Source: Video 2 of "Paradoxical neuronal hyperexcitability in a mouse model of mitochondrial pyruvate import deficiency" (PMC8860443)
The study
The authors use a tamoxifen-inducible Cre (CamKIIa-CreERT2) to delete Mpc1, a subunit of the carrier that brings pyruvate into mitochondria, in adult mouse glutamatergic neurons. They test how this affects metabolism, neuronal activity and the response to pro-convulsant drugs.

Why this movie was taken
It shows a cultured (organotypic) hippocampal slice of the knockout genotype (neuro-MPC1-KO); Video 1 is the wild-type counterpart. Neurons express the calcium sensor GCaMP6s from a virus with the synapsin promoter (greyscale, brighter when calcium rises). The CA1 area was imaged by spinning disk confocal with a 10x objective. Slices were pre-incubated for 15 min with 2 mM PTZ, a GABA receptor antagonist, then imaged after adding 50 µM carbachol; both stayed present. Single panel. Acquisition was at 8.9 Hz (112 ms per frame), but playback timing of this file is not stated. No clock or scale bar; the usual field was 420 x 420 µm, and this file may be cropped.

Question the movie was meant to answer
What spontaneous calcium activity do individual neurons in the knockout slice show under PTZ, and how is it arranged in time across cells?

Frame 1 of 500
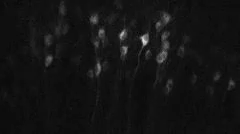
The CA1 pyramidal neurons of this knockout slice are mostly quiet or only weakly active at this instant. Their somata sit in a loose band, and several send a single apical dendrite out of the same side of the layer, presumably into stratum radiatum, where CA3 inputs normally arrive. GCaMP6s fills the cytoplasm and leaves a dim nucleus in many cells, as expected of a sensor kept out of the nucleus in healthy neurons. Synapsin also drives expression in interneurons, so not every labelled cell need be excitatory or lack MPC1.

Normally, spikes open voltage-gated calcium channels, and GABA release from interneurons limits how many pyramidal cells fire together. PTZ weakens that brake by blocking GABA-A receptors, while carbachol activates muscarinic receptors, which in pyramidal cells is known to depolarise and to suppress the M-type potassium current. The movie asks how neurons whose mitochondria cannot import pyruvate by this carrier behave under that push.

One neuron stands out, bright through its soma and well down its apical dendrite, while close neighbours stay dim. It may be firing, or it may simply express more sensor or carry high resting calcium; only change over time will tell. There is no sign of population-wide synchrony yet.

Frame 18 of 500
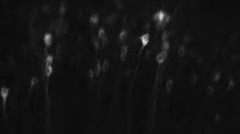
CA1 neurons are now firing one after another rather than together. A neuron at the far, basal-side edge of the layer brightens first. A cell in a separate column follows almost at once, then one at the layer's end, and last another soma in that same column. Meanwhile several mid-layer neurons dim, so calcium is being cleared in some cells as it enters others, which is not a population burst. No front sweeps along the layer either. Probably carbachol's depolarising drive brings each cell to threshold separately, with some local synaptic recruitment possible in the column.

In the active column, GCaMP6s signal rises in an apical dendrite along with the soma. This fits back-propagating spikes opening dendritic calcium channels, as known in CA1. The first cells rise within about four to eight frames and the last takes about ten, probably a longer spike train. The fading cells lose their signal gradually, partly because GCaMP6s releases calcium slowly.

The standout neuron brightens by about a quarter until near frame 9 and then slips back, so at least part of its signal follows firing; high sensor expression or resting calcium may add to it.

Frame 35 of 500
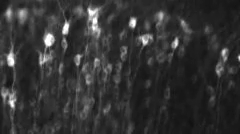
CA1 switches from one-at-a-time firing to a network burst. At first only scattered cells light up: one toward the far end of the layer, then one near its basal edge. From frame 28 the diffuse neuropil brightens on both sides of the layer, and many somata and dendrites follow over the next two to six frames. That lead suggests active axons and fine dendrites come first, so shared excitatory drive is more likely than cells each reaching threshold alone. With PTZ weakening GABA-A inhibition, recurrent or CA3 input could spread this way; the last single cells need not be its trigger. The neuropil starts rising across the field within about a frame, so no travelling front can be resolved.

Recruitment is uneven. One half of the layer rises about twice as much as the other, while some previously active cells, such as the lower soma in the column, fade as neighbours rise. They may be recovering from earlier firing, though brighter neighbours could also mask them.

The standout neuron dimmed before the burst, so part of its earlier brightness was probably activity-related. This clip alone cannot tie the burst to MPC1 loss.

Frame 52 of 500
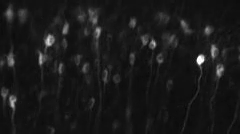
The network burst subsides and CA1 returns to scattered firing. The neuropil and most somata hold their calcium for several frames, then fade together from about frame 43, especially in the half of the layer that was recruited most densely. Shared synaptic drive has probably stopped, letting pumps and exchangers clear calcium; synaptic depression and potassium currents that follow spiking could end such a burst, but neither is visible here.

As the fade begins, a neuron in the sparse half, barely detectable during the burst, becomes the brightest cell within about two frames, soma and apical dendrite together. The steep rise suggests a strong spike train. Its brightness then persists, through continued firing, slow sensor decay or detector saturation. A neighbour brightens alongside it and a third rises a few frames later, while most cells dim, so recruitment stays local.

These cells start as the shared drive is ending, so something other than the burst's peak input carries them over threshold. Carbachol probably helps, since muscarinic drive is known to let mouse CA1 pyramidal cells keep firing after a stimulus has ended (PMC7072216).

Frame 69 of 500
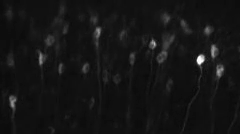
CA1 is now mainly recovering: the neurons recruited most densely in the burst clear their calcium while few new cells fire. In that half of the layer, a round soma loses much of its GCaMP6s signal by about the middle of the interval and then fades more slowly, and several neighbours decline with it. An adjacent spindle-shaped neuron stays sharp and bright, so this fading is more likely calcium removal and sensor unbinding than defocus.

Small, separate activations continue. A ring-shaped neuron in the sparser half brightens early, a blurred cell on its basal side follows, and a few faint basal-side somata appear only near the end. The two close neighbours may share input, but no wider recruitment follows.

The brightest neuron barely fades while others do, making slow sensor decay alone a poor explanation. Continued firing or sustained high calcium is more likely, though saturation could hide a fall. Its filled-looking soma could also mean sensor inside the nucleus, sometimes a sign of a stressed cell.

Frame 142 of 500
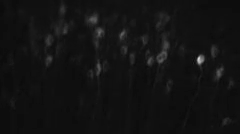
CA1 goes through two more population bursts, starting near frames 84 and 109, then falls nearly quiet. In each, many somata, apical dendrites and the neuropil brighten together across the layer, and the neuropil stays above half its peak for only about seven frames. Between them the neuropil and most somata dim, so synchronous drive probably stops and restarts about 25 frames later. This recurrence strengthens the case for shared synaptic excitation under weakened GABA-A inhibition.

Membership partly repeats. The large round neuron in the densely recruited half and a mid-layer pyramidal neuron join the first of these bursts and stay bright through the gap, probably from strong firing plus slow sensor decay. A basal-side neuron lights up strongly only in the second, so recruitment varies. All three then dim markedly, without lasting calcium overload.

The persistently bright neuron does the opposite of the network: above its surroundings it loses about a quarter of its signal in the first burst and half in the second, and recovers within about ten frames each time, on top of a slow decline. Its outline neither spreads nor moves, so defocus is unlikely and its calcium probably falls. A firing pause from depolarisation block or from remaining inhibition could do this; spikes are not visible.

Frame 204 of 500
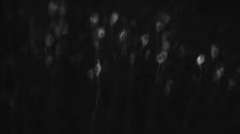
CA1 goes through two network bursts, a strong one starting near frame 152 and a weak one near 173, then returns near baseline. A mid-layer neuron brightens first, while most cells are still quiet. Then somata, apical dendrites and the neuropil rise together, so shared excitation under weakened inhibition still fits. The second burst comes after only about 21 frames and raises the neuropil by roughly a third as much, as expected if synapses or cells had not yet recovered from the first.

Two neurons stand out: a basal-edge pyramidal cell, weak in earlier bursts, whose apical dendrite now lights up far into the presumed stratum radiatum, and the large round cell further along the layer. Both stay bright through the gap and the second burst, then clear their calcium, the basal-edge cell more slowly. It stays sharp and in place as the second burst passes.

A spindle-shaped neuron fades after the bursts and brightens again with its dendrite from about frame 195, so cells active between bursts may fall silent for a time and then resume firing.

The persistently bright neuron again dims, by over half in the first burst and about 40% in the second, and recovers after each.

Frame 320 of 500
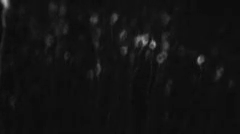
CA1 fires two intense network bursts, starting near frames 223 and 280, and quiets after each with a few neurons still high in calcium. In both, somata, dendrites and neuropil light up across the layer, as expected if recurrent or CA3 excitation escapes weakened GABA-A inhibition. Each lasts about 10 to 12 frames at half height.

As the first burst ends, near frame 235, a mid-layer neuron switches on abruptly through its soma and long apical dendrite, and a neighbour rises with it. The mid-layer neuron stays bright for some 20 frames and then clears its calcium. Such cells begin when shared drive is fading, so their own persistent firing under carbachol probably carries them.

After the second burst the neuropil has largely dimmed by frame 295, but a basal-edge pyramidal neuron stays bright down its apical dendrite until after frame 303. A neuron at the field's edge and a mid-layer cluster remain bright now, so recovery differs between cells.

The spindle-shaped neuron is dark for some 30 frames after the first burst and active again just before the second, which fits post-burst silence. The persistently bright neuron loses more than half its signal in both bursts, without blurring or moving, and regains it within about ten frames.

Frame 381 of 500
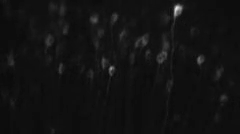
CA1 fires another population burst, preceded and followed by strong firing in single cells. By frame 330 a neuron at the large round cell's position has brightened through its soma and apical dendrite, yet at frame 340 the layer is still mostly quiet, so its activity alone does not ignite the network at once. Its soma is narrower and lies slightly nearer the basal side than the round one that lights up in the burst, so these are probably two overlapping neurons. The burst starts near frame 341, and by frame 346 somata, dendrites and neuropil are bright across the field, again fitting shared excitation under weakened GABA-A inhibition. It comes about 61 frames after the last, against about 25 for the closest earlier pairs, so the rhythm is irregular.

The neuropil is almost dark again by frame 361, while the round neuron and several basal-side cells clear calcium over the next 20 frames. A different basal-edge pyramidal neuron switches on near frame 351 as the burst wanes, and remains bright down its apical dendrite. A smaller mid-layer cell does the same near frame 358. Their intense firing probably outlasts the network drive.

The persistently bright neuron again loses about half its signal during the burst and recovers within about ten frames of its end. Its outline stays sharp, and other cells lose calcium as fast, so a real pause in calcium entry is likelier than defocus.

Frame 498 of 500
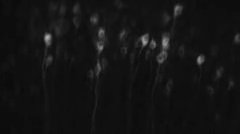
CA1 fires one more population burst, the strongest of the movie, then returns to cells firing one after another. It starts near frame 412, some 71 frames after the previous one, peaks at 418 and is waning by 430; the neuropil has largely darkened by frame 439. Somata, dendrites and neuropil are bright across the layer, so shared drive again fits, and the long preceding rest may have let synapses recover more fully.

A mid-layer pyramidal neuron, weak in earlier bursts, joins near the peak. A close pair in the neighbouring cluster switches on only near frame 425, as the burst ends. All three stay bright down their apical dendrites until about frame 464, probably through prolonged firing plus slow sensor decay. Their outlines stay sharp as they dim, which supports real calcium clearance.

The basal-edge neuron that outlasted the previous burst is dimmer in this one but never returns to its old baseline, so strong firing passes to different cells.

A pyramidal neuron brightens by frame 481, then two cells in the mid-layer neuron's column by frame 489, and another further along by frame 498. The column may share local input.

Most neurons still clear their calcium after repeated bursts.

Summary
CA1 neurons in this knockout slice alternate between scattered firing and population bursts. PTZ weakens GABA-A inhibition and carbachol supplies depolarising drive, so recurrent or CA3 excitation probably spreads until synaptic depression or potassium currents stop it; none of these mechanisms is visible directly. Nine bursts start near frames 28, 84, 109, 152, 173, 223, 280, 341 and 412, the one at 173 weak. Each time the neuropil starts to brighten across the field within about a frame, and most recruited somata follow one to three frames later.

If playback preserves acquisition frames, the gaps of 21–71 frames equal about 2.4–8 s, and the bursts last about 6–14 frames at half height, or 0.7–1.6 s. Some somata stay bright longer, then clear their calcium. Scattered firing resumes by frame 498.

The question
Under PTZ plus carbachol, individual knockout neurons show solitary transients, transients that outlast bursts, and, in one cell, near-continuous high calcium. Across cells, sequential firing (frames 18, 481–498) alternates with recurrent, irregular synchrony. A core group, such as the large round neuron, joins nearly every burst, while other strong responders change. Several cells that are active between bursts, such as the standout and spindle-shaped neurons, fade after most bursts and resume before the next. Single-cell activity just before the bursts at 28, 223 and 341, at the round soma's position, comes from a narrower, slightly displaced soma, probably an overlapping neuron. It precedes too few bursts to be a likely trigger.

The temporal pattern is clear, but slow GCaMP6s blurs spike timing, cells overlap, and labelled cells may include interneurons. The wild-type video shows scattered firing and no field-wide burst: by the same threshold at most 43% of its field is above baseline at once, against 94% here. With one slice each, this agrees with greater synchrony in the knockout but cannot show that MPC1 loss causes it.

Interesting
1. One neuron, dark at frame 35, switches on near frame 42, fades slowly until about frame 230 and stays bright to frame 498. In each of the eight later bursts it loses about 25–65% of its signal and then recovers. Its outline does not spread or move, and other cells lose calcium as fast, so a firing pause is likelier than defocus. Depolarisation block, remaining inhibition or acid quenching of the sensor could explain it. The dips are clear, their cause uncertain. Test: patch recording with muscarinic and GABA-B block.

2. Some neurons switch on abruptly as a burst ends, near frames 42, 235, 351, 358 and 425, and outlast it by tens of frames. Most mouse CA1 pyramidal cells fire persistently after a brief stimulus in carbachol (PMC7072216), so the burst could act as that stimulus. The timing is clear, the mechanism a guess. Test: TRPC4/5 or muscarinic block.

3. Bursts after longer gaps tend to be longer and stronger (rank correlation 0.82 for length, 0.74 for size, eight gaps), and gaps lengthen late: 50, 57, 61, then 71 frames. Depression at CA3 recurrent synapses can take several seconds to recover (PMC3884140), which fits; energy limitation is another possibility. Moderate confidence in the trend, low in cause. Test: longer recordings in both genotypes, with field potentials and ATP or lactate sensors.

